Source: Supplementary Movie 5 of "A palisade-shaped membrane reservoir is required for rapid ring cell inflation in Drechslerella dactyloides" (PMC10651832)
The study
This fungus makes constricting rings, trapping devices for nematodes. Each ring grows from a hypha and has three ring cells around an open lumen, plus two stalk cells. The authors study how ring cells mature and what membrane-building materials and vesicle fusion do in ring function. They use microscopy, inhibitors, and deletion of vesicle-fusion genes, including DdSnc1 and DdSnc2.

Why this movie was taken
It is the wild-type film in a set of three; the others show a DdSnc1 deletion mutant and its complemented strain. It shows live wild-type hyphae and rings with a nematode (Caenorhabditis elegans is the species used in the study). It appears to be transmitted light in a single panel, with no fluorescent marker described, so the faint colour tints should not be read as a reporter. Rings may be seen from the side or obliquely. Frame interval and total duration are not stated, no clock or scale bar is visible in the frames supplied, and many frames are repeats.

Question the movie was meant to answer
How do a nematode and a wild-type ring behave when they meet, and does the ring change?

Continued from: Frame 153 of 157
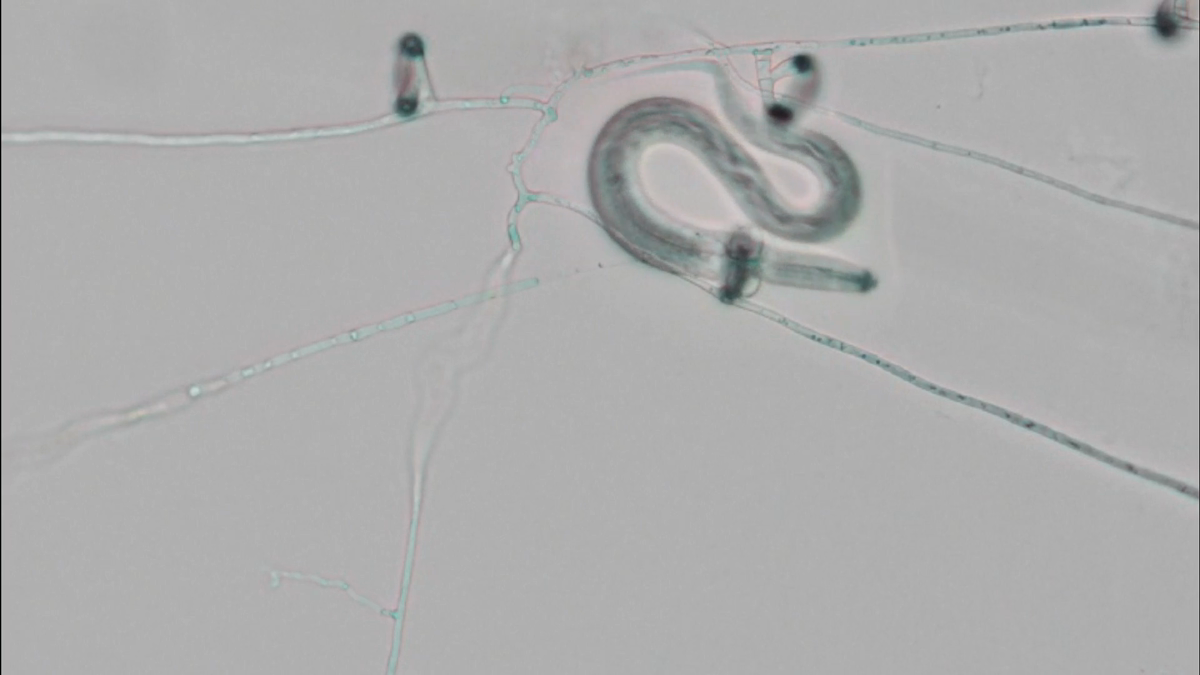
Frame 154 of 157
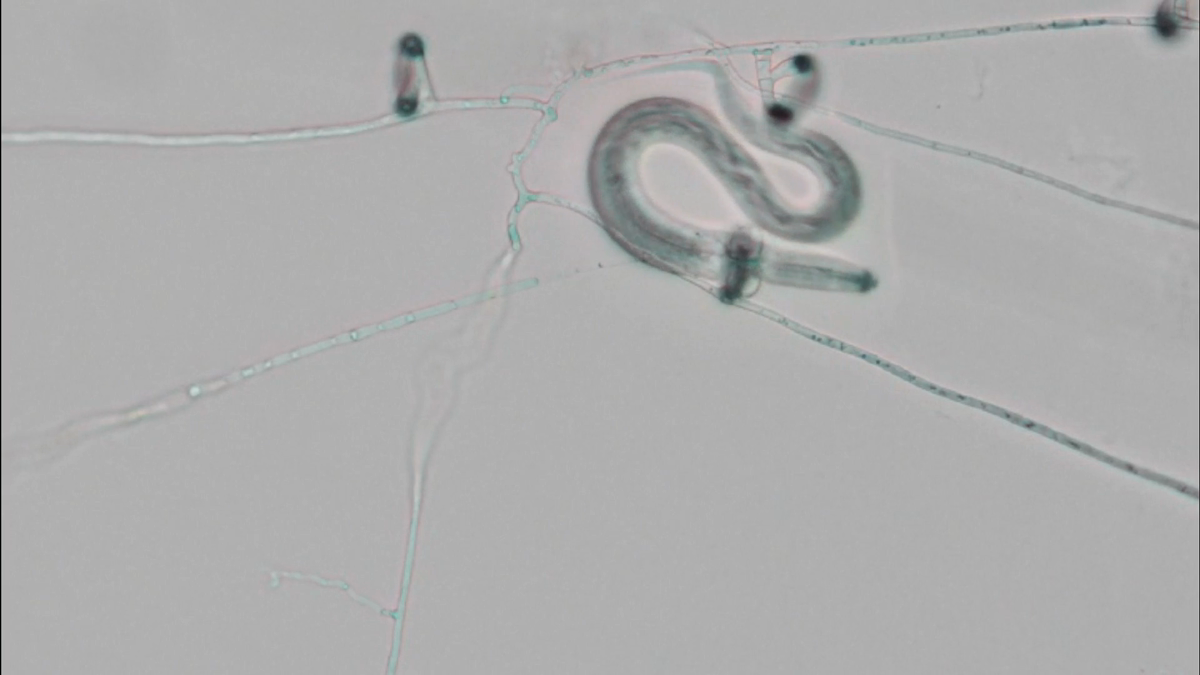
The nematode and the ring holding it do not visibly change over this single-frame step. The trunk fold, gut-lumen kinks, tail and head all keep their positions, and the ring's rounded segments and clear lobes are the same. This may be a repeated frame, so the stillness cannot be read as exhaustion or paralysis, especially as the worm was bending just before.

The step adds no evidence of further water uptake or membrane expansion in the ring cells, and the inflated form is kept. The neighbouring trap beside the worm's outer bend keeps its compact, dark cells too, although the trunk has pushed its near end aside, so contact from outside has still not produced visible swelling there.

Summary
Drechslerella traps with rings of three cells. In related work, a worm rubbing the inner faces triggers signalling, then rapid water uptake and inward swelling; ring cells can triple in size within seconds (PMC9769606). This needs added membrane, probably delivered by vesicle fusion. Here the worm reached the ring by frame 9 and had its head through by frame 18. Between frames 23 and 42 it slid farther in, the length of head beyond the dark band growing by roughly two thirds. Its neck then stalled to about frame 71 and crept only slightly farther by frame 100, while the rear kept pushing and the trunk folded. Through all this the ring cells stayed narrow and dense, with a tall clear outline and some open lumen. Between frames 123 and 124, one step between distinct images, the band broke into segments and the outline vanished; by frame 129 rounded clear lobes had closed around the neck. That form lasted to the end while the worm bent and swung about the ring.

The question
Answered in outline. The nematode enters a wild-type ring head-first, pushes part of the way through, and is then clamped when the ring inflates abruptly and lastingly at frames 123 to 129. The change survives later head swings, so it is not tilting. The complemented-strain film of the same set shows a similar late switch to rounded lobes; in the DdSnc1 mutant film a worm passes almost entirely through a ring that keeps its dark, uninflated look. The side view prevents measurement of cell volume or lumen closure. Speed in seconds cannot be given without a frame interval, and one film per strain does not establish DdSnc1's role.

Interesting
1. The ring tolerated prolonged rubbing, including a stalled neck, before inflating. This could mean a force threshold, summed stimuli or slow signalling. I am confident of the delay in frames, but not in seconds; a similar delay in the complemented strain makes a chance defect of this ring less likely. Timed micropipette pushes of known force, with calcium imaging in ring cells, would test it.

2. The neighbouring trap was pushed aside by the worm's trunk around frame 71, sprang most of the way back by frame 92, and was pushed again from about frame 102, yet kept compact, dark cells. Sensing may be confined to the inner face, or the push may have been too weak. Confidence is low, from one ring; equal forces on inner and outer faces would separate these.

3. Before capture the stalled worm mostly pushed forward, with wide head swings and no clear reversal (frames 38 to 105); the neck may have slipped back slightly around closure. Anterior touch normally makes C. elegans reverse while suppressing head movements, which helps it escape from such rings (PMC3614513). Slow, distributed contact may evade this response, and the movements may add stimulation. I am fairly sure of the behaviour, not its cause; touch-insensitive and tyramine-deficient worms could be compared for escape and time to inflation.

